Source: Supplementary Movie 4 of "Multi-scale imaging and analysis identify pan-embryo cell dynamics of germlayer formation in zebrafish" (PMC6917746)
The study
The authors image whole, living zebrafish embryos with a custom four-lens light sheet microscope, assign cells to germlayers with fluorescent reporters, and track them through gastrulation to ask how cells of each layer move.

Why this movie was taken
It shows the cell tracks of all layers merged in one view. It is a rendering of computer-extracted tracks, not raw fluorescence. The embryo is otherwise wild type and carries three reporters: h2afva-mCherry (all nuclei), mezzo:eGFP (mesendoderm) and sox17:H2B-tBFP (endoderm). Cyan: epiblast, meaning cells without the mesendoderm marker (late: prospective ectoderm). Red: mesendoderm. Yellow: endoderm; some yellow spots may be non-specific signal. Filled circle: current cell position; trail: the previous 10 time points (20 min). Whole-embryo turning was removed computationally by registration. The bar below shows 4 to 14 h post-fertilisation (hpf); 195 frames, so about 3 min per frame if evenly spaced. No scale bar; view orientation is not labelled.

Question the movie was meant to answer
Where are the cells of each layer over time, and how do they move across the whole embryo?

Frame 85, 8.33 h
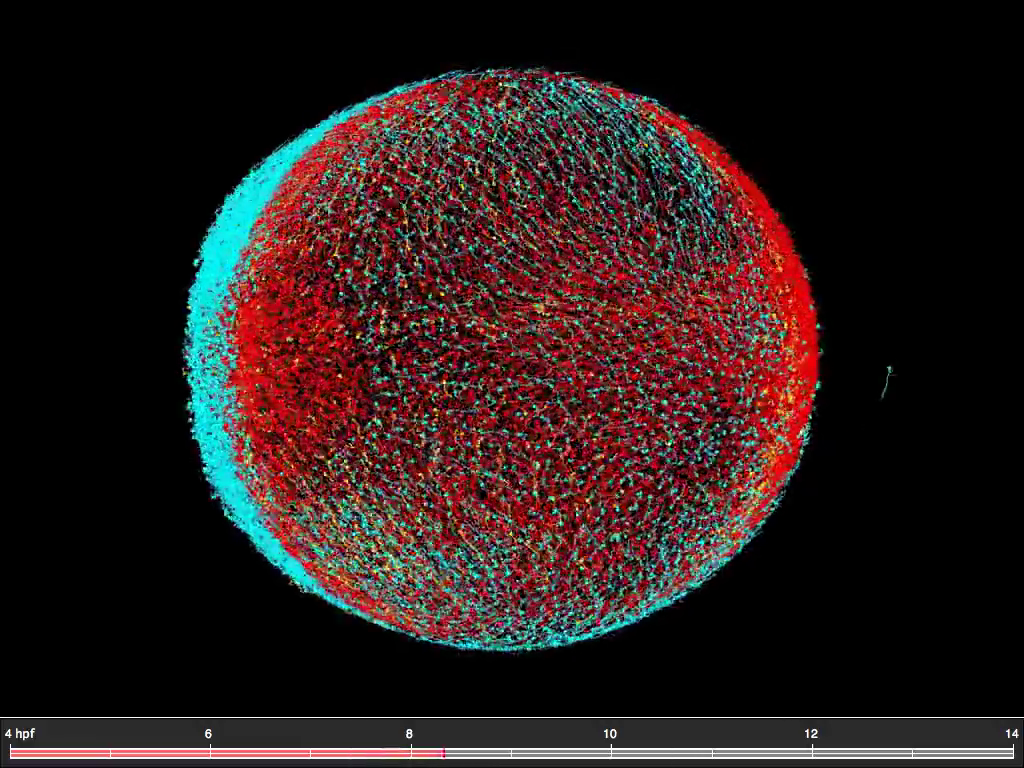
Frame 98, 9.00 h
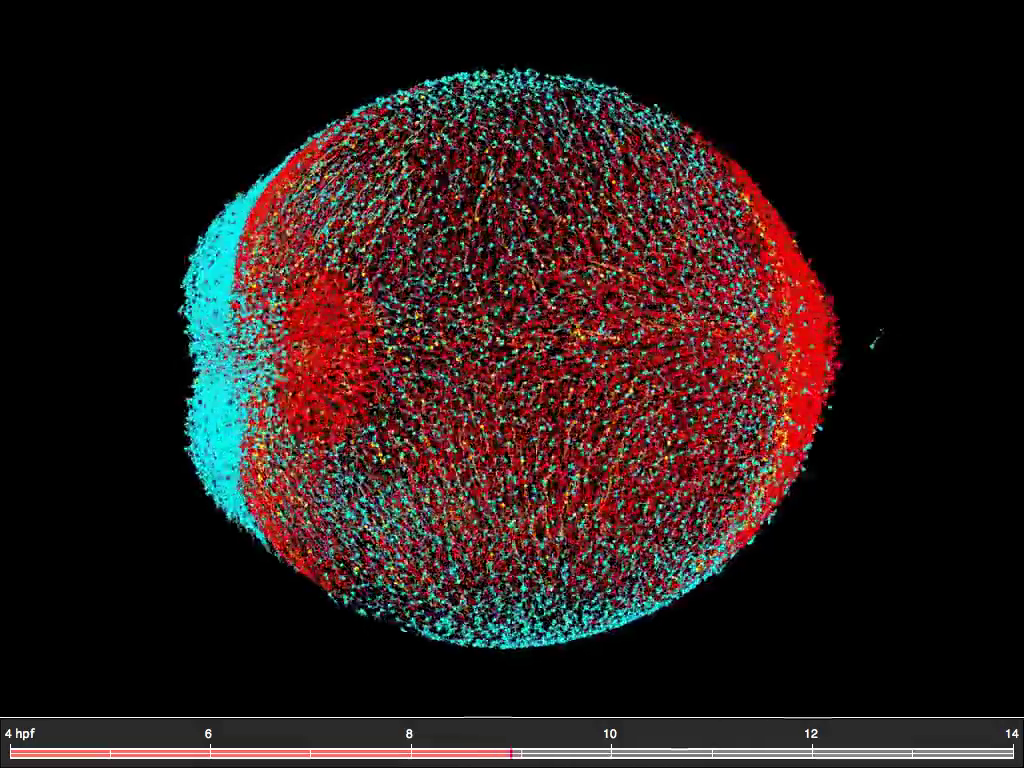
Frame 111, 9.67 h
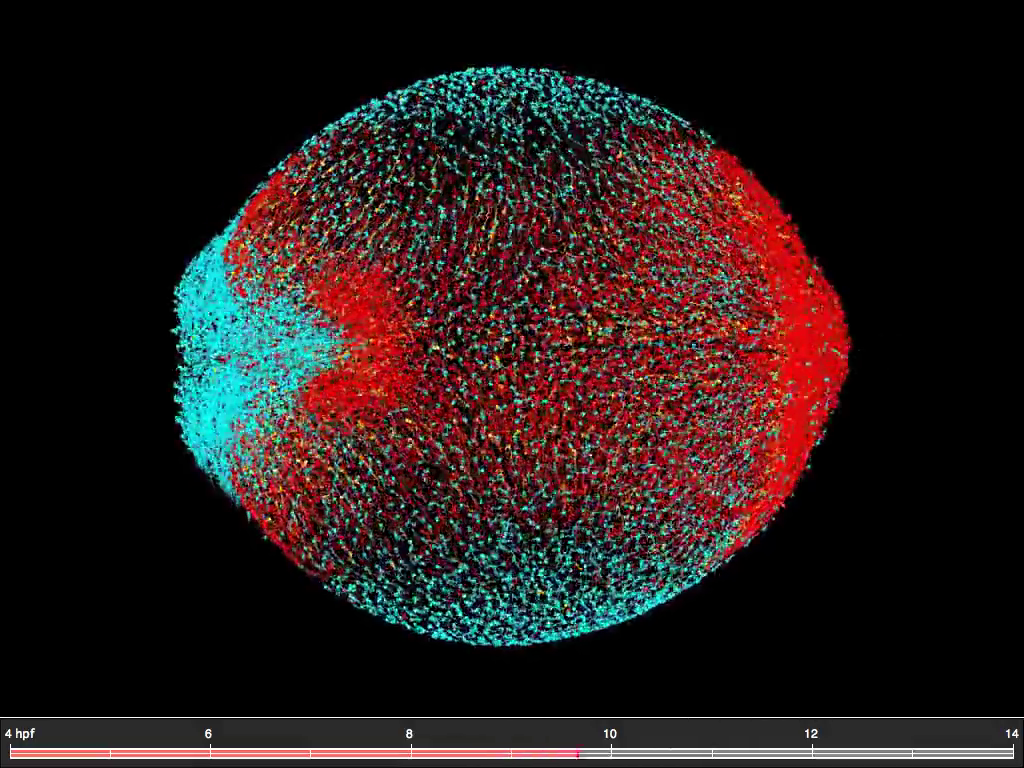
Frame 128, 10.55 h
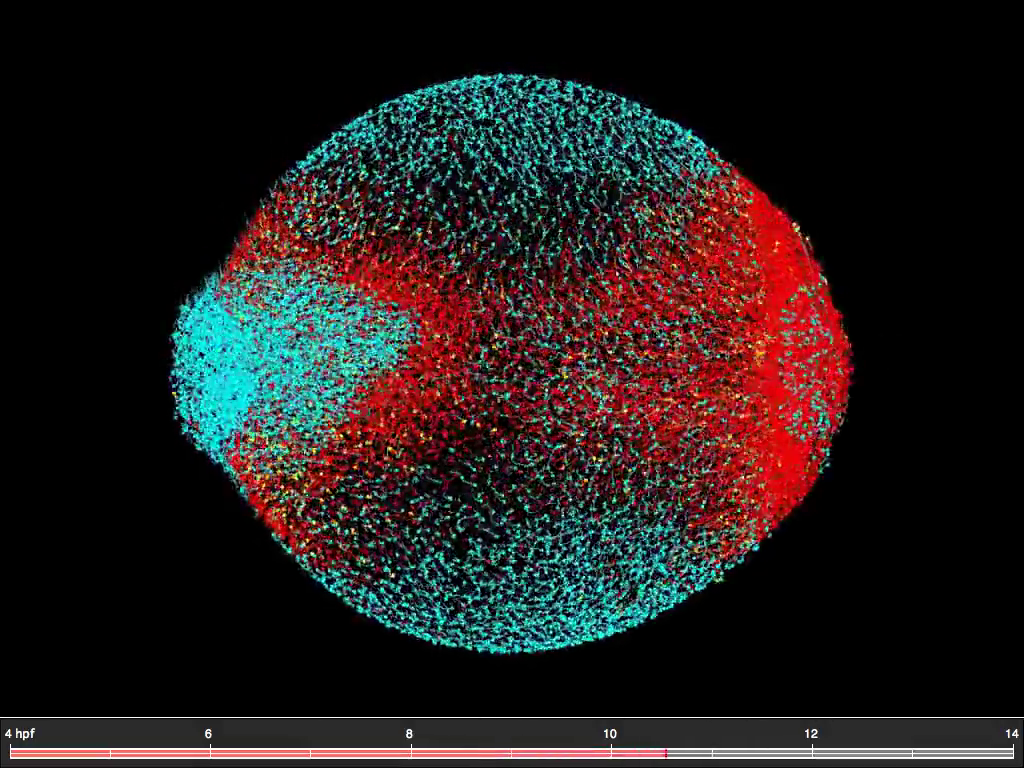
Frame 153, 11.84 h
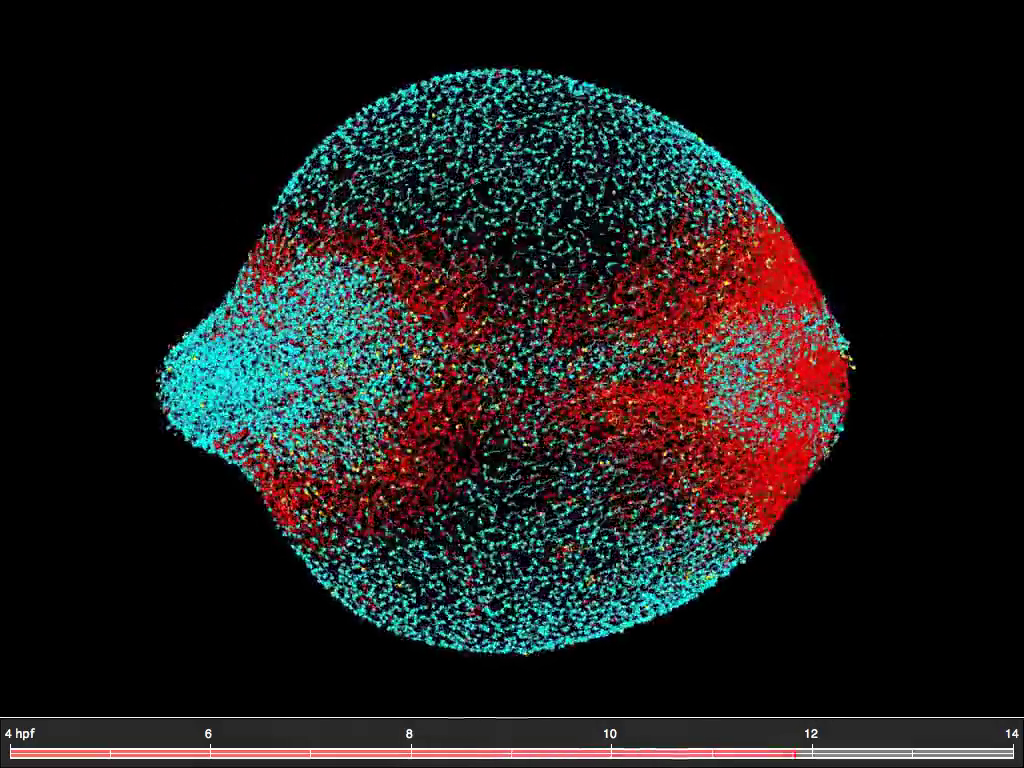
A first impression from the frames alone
Neural wedge tip appears to advance faster than the prechordal front it overlies. From about 9.1 to 10.9 h the mezzo-negative wedge cuts deeper into the mezzo-positive cluster. Its tip closes on the cluster's front, and the uncovered mesendoderm thins from a rounded field to a crescent to a V. The tip therefore covers more projected distance than the front, most clearly between 9.4 and 10.0 h. The wedge is nearer the embryo's outline, where foreshortening makes motion look slower, so the true difference could be larger. If prechordal plate simply carried the overlying neural tissue forward, the wedge should not outrun it. This suggests that neural convergence and extension has its own forward drive from about 9 h, or that the two layers slide with little coupling. A changing density threshold in the merged rendering is the main alternative.

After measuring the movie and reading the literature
Brain wedge closes in; independent drive not shown
In a tracked zebrafish embryo the coloured edge of the future brain closes on the front of the tissue beneath it, but in three of four time bins neural cells moved slower than the deeper cells under them, and the surface label is missing over that front.

What could not be tested comes first: there were no individual 3D tracks of paired cells, no second embryo, no raw reporter intensity and no perturbation. Any cause given here is inference.

At the end of zebrafish gastrulation the future forebrain gathers over the prechordal mesendoderm, whose leading cluster approaches the animal pole. The first reader saw the neural wedge cut into that cluster and inferred that neural tissue drives itself forward or slides with little coupling.

The closing edge is seen. In Movie 4 the tip advances 4.05 px per frame against 2.95 for the cluster's far edge. In sagittal Movie 5 the tip is faster at four of four thresholds over 9.4-10.9 h, and the gap falls from about 25 degrees at 10 h to 9-10 at 12.2 h. The two movies disagree for 9.4-10.0 h: the front is faster at four of four thresholds in Movie 5. I could not resolve this.

Edges are not cells. Comparing regional speeds of cyan and red nuclei at the same angles, the deeper cells are faster in three of four bins of the reader's window at both lags, with intervals apart in three of those six comparisons. At 10-10.5 h neural cells are nominally faster, with very wide intervals. Later they are equal (11-11.6 h) and then neural cells are faster (11.6-12.2 h; intervals apart at one of two lags). Further behind the tip the deeper cells are nominally faster in twelve of twelve. So neural cells leading is not shown inside the window, and a late lead is possible.

The cyan tip is also a doubtful marker. Epiblast was defined by subtracting mezzo signal. Over the cluster the outermost cells are cyan in 0-11% of samples at 9.05-10.7 h, against 99-100% just ahead, although enveloping-layer cells should cover it. The missing label is seen; subtraction as its cause is inferred. Relabelling could supply up to half of the early cyan gain (8.9-9.6 h), but total thickness also rises from about 40 to 70 px, so tissue does gather there.

The mesendoderm under the wedge outpaces the leading cluster at 10.5-11.6 h, which would compact it, but is slower at 10-10.5 h, so catch-up is not continuous.

The source paper plots a residual mesendoderm shift towards the anterior relative to epiblast. PMC12227548 reports neural convergence, internalisation and anterior movement, proposes dragging by rear prechordal cells, and finds rear speeds finally exceeding front speeds. These broadly account for the pattern. The useful remainder is a caution: in this embryo, epiblast cells over bright mezzo tissue are undercounted.

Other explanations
1. Independent neural drive or sliding, neural cells ahead of mesendoderm. For: tip edge faster than front edge on average; cyan nominally faster than red beneath at 10-10.5 and 11.6-12.2 h. Against: red faster in 3 of 4 bins of the window at both lags, and 12 of 12 comparisons further back; published proposal that rear mesendoderm drags neural cells forward. Note that unequal speeds do show some relative motion; what is unsupported is neural cells leading. About 15%.
2. Pure relabelling. For: missing surface label over the cluster; red loss about half of cyan gain at 8.9-9.6 h. Against: total thickness rises, and cyan cells themselves move forward. About 12% as sole cause, likely a contributor.
3. Foreshortening. Against: the net closing is also in sagittal Movie 5, and an approximate correction of Movie 4 keeps it. About 3%.
4. Rendering density or dimming of the cluster. For: far edge hard to place late; early tip rate in Movie 5 varies with threshold (15-43 deg/h). Against: at 9.4-10.9 h the tip is faster at 4 of 4 thresholds in Movie 5; thresholds were not varied in Movie 4. About 5%.

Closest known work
Nearest: PMC12227548 (2025, opened). Same tissue, 7.5-10 hpf: neural cells converge, internalise and then move anteriorly with thickening; front prechordal cells slip against neural cells; rear cells adhere and are proposed to drag them forward; rear velocities eventually exceed front velocities. Left as new here: only a description of the tip-to-front gap to 12.2 h in one embryo, and the missing surface label.
PMC4022452 (opened in passages): neural plate and mesoderm move together during convergence; neural movement is disrupted without mesoderm. Differs: axial level and axis.
PMC7531155 (opened, first part): review; the neural keel advances anteriorly beneath the eye field. Differs: no prechordal comparison.
PMC4339552 (abstract only, not opened): Sin1 and prechordal migration.
The 2017 friction study was not found by search and is not used.

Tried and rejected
Frame-to-frame correlation in Movie 4 gave about zero even where edges clearly move; static trails probably dominate, so the null was discarded. Lag 8 in Movie 5 decorrelated. A coarse first pass was refined; it also put red under the wedge at or above cyan in most bins, except 10-10.5 h and the last. Hole finding in Movie 6 after frame 106 mostly picked background outside the embryo. Front edge before frame 88 in Movie 4 was unstable. My first version left out the 11.6-12.2 h paired speeds, overstated rear catch-up, and blamed foreshortening for the 9.4-10.0 h disagreement; all three are corrected.

